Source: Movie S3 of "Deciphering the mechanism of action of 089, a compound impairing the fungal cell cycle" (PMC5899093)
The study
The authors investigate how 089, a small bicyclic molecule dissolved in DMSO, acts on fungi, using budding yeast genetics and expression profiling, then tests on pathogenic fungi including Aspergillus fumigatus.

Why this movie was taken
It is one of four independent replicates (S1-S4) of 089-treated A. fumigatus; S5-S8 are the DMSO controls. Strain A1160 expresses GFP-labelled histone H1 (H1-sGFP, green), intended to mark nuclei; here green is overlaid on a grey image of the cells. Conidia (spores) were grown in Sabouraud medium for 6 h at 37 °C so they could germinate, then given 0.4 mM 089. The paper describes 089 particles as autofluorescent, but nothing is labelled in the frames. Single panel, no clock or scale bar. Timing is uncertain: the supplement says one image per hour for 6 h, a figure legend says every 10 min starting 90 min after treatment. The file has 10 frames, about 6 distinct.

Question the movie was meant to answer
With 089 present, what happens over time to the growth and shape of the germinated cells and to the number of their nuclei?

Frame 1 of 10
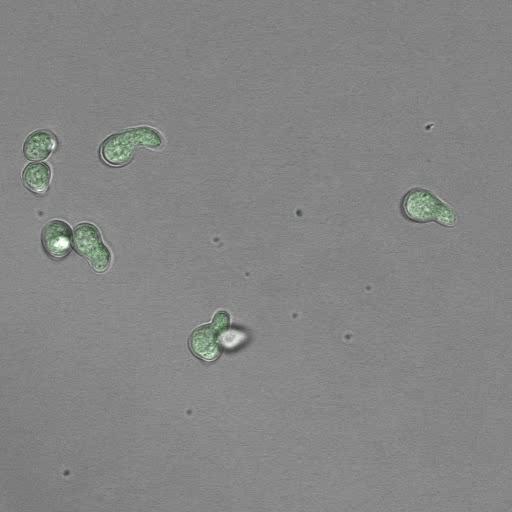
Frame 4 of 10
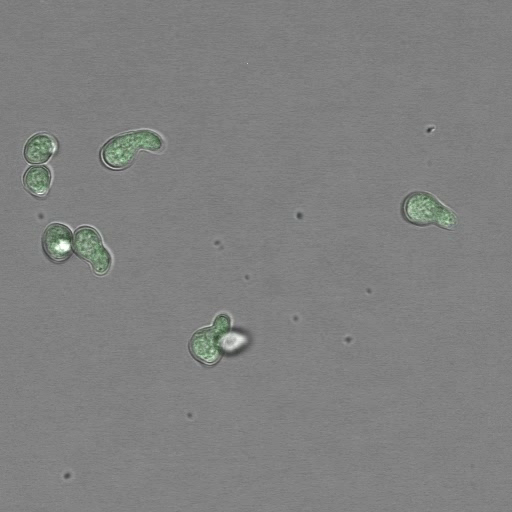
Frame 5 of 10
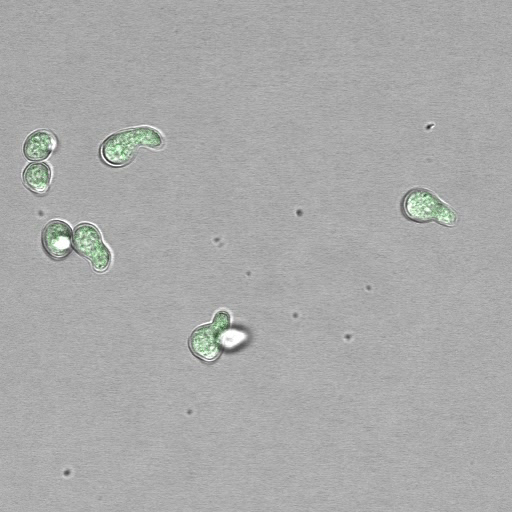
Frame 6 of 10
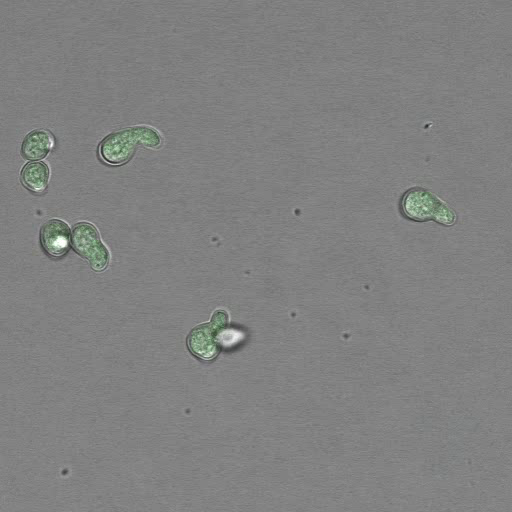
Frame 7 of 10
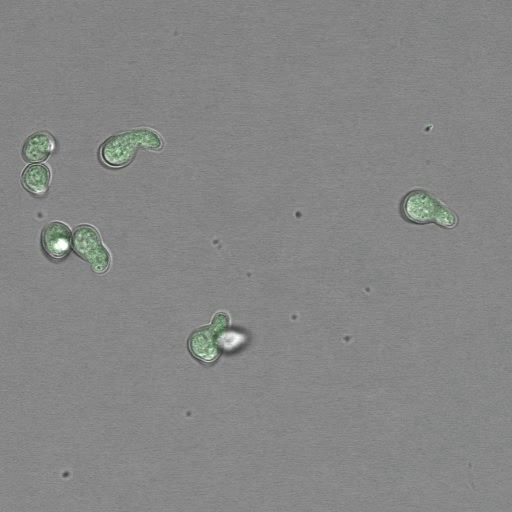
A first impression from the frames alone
The whole cytoplasm appears frozen, alike in unpolarised spores and in germlings. Seen: granules and mottling in spore bodies and germ tubes keep recognisable positions from image to image. Small late differences come with a change in edge contrast that fits a focus shift. The earlier comparison found that contents of DMSO spores rearrange between images. Known: an inhibitor limited to polarity or tip secretion need not stop organelle movement, and in budding yeast energy depletion restricts organelle movement far more than loss of actin or microtubules alone (PMC4850707). Inference: 089 may cause energy loss, cytosolic acidification with stiffening of the cytoplasm, or rapid death that preserves cell shape. The growth arrest could then follow from a physical change of the cytoplasm. The movie cannot separate these, and the sampling is too sparse to exclude small local movements.

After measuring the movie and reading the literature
Drug-treated fungal cells show no visible internal movement
In all 7 cells of this movie (one of them uninformative because a bright spot dominates it) and in 2 of 2 other treated movies opened, grey speckles inside the fungal cells largely keep their places from image to image, but the movies cannot tell dead or arrested cells, trapped drug granules and a stiffened cytoplasm apart.

The limits come first. No viability dye, washout, ATP, pH or fast tracking exists for these cells, so no cause of immobility was tested. My grey-texture measure also failed to separate treatment from control cleanly: DMSO spore cores score 0.81-0.89 image to image, against 0.95 in S3 and 0.89 in S2.

Fungal germlings normally churn: nuclei shift and divide and the tip extends. In 3 of 3 DMSO movies this is plain by eye; in a spore body that has not yet sent out a new tube, bright nuclei take new positions in successive images.

In the 089 movie nothing comparable is visible. All 7 spore or body regions correlate with the first image at 0.89 or more through frame 7, though one is dominated by a bright spot. In five masks covering all cells the value at frame 7 is 0.88-0.97, against a rotated null of 0.05-0.31. Most bright granules stay within 1.5 px. Across S1-S3, 13 of 13 masks exceed their null in every frame. Background noise is mostly unrelated to frame 1, though some adjacent frames share it. The late loss is common to all cells and accompanies an edge-contrast change, so focus drift is likely. In S2 the pattern departs by frame 6 and returns by frames 8-9. Against this reading, the green pattern is poorly conserved in S1, S2 and one S3 mask, and germ tubes were not measured apart from bodies.

The first reader proposed energy loss, stiffening or rapid death. One further fact bears on it: no treated cell shows discrete histone-GFP nuclei, and green is diffuse in 10 of 10 measured cores, while 6 of 7 DMSO cores are strongly punctate. The paper shows that 089 itself fluoresces and speckles treated cells (Fig. 4c), yet the movies' green is captioned as nuclei. So the statement that nuclei did not divide cannot be verified here. Missing nuclei plus immobility most simply suggest dead or grossly arrested cells, an inference that the reported lethal concentration above 1 mM speaks against, in different conditions.

The paper does not mention immobility. Killed or arrested Aspergillus is known to behave this way: fungicidal peroxide stops mitochondrial dynamics, and long olorofim exposure leaves nuclei almost static. Solid-like cytoplasm is established in yeast by methods absent here. I judge this an ordinary accompaniment of arrest. Decisive tests: viability dye, washout, a separate DNA stain or untagged strain, and fast tracking beside heat-killed and energy-depleted controls.

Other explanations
(a) The tracked speckles are 089 granules on or in the cell and do not report organelles: about 20%. For: Fig. 4c shows very similar speckled treated cells and labels the green as drug. Against: the green pattern is less persistent than the grey, and this alone does not explain arrested tips.
(b) Living cells with a solid-like cytoplasm: about 7%. For: immobility is alike in spores and germlings. Against: no pH, ATP, washout or fast imaging; untested.
(c) Viable cell-cycle or polarity arrest with ordinary slow, local or returning movement missed by sparse sampling: about 15%. For: DMSO cores also keep high image-to-image grey correlation. Against: extrema persist across 6-7 images in S3.
(d) Codec copying: about 3%. Mostly rejected, though some adjacent pairs share noise.

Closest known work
Nearest opened: PMC5960683 (passages): fungicidal H2O2 arrests mitochondrial dynamics in A. fumigatus hyphae, and GFP fades in dying compartments. Same: species, organelle arrest with killing. Differs: agent, marker, death demonstrated.
PMC7345704 (passages opened): A. fumigatus H1-GFP after 24 h olorofim, growth halted, nuclei almost static. Differs: nuclei visible, other drug, long exposure.
PMC4850707 (passages opened): energy depletion and acidification arrest organelle movement in yeast, far more than latrunculin or nocodazole. Differs: viable cells, pH measured, fast tracking.
PMC5899093 (source, opened): growth arrest under 089; no cytoplasmic immobility.
PMC4811765, PMC6857596: abstracts only. PMC12884456: opened, find terms matched references only; abstract says AmBisome arrests growth in under 15 min.
Left as new: only that 089 is another agent under which arrested A. fumigatus cells look internally static in sparse images.

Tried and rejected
Grey correlation as treated-versus-DMSO test: failed as a discriminator; not used for the contrast.
Automatic nucleus counting in DMSO: failed on saturated, touching nuclei (counts 0-3 where more are visible); its displacements are not relied on. Nuclear movement rests on images.
Green texture as a second immobility measure: inconsistent, low in S1, S2 and one S3 mask. Photon noise, chroma compression or real change could explain it; not resolved.
Repeated frames or codec copying: mostly rejected, with some adjacent pairs sharing noise.
Real late rearrangement or slight protoplast shrinkage at frames 8-10: focus drift preferred, not excluded.

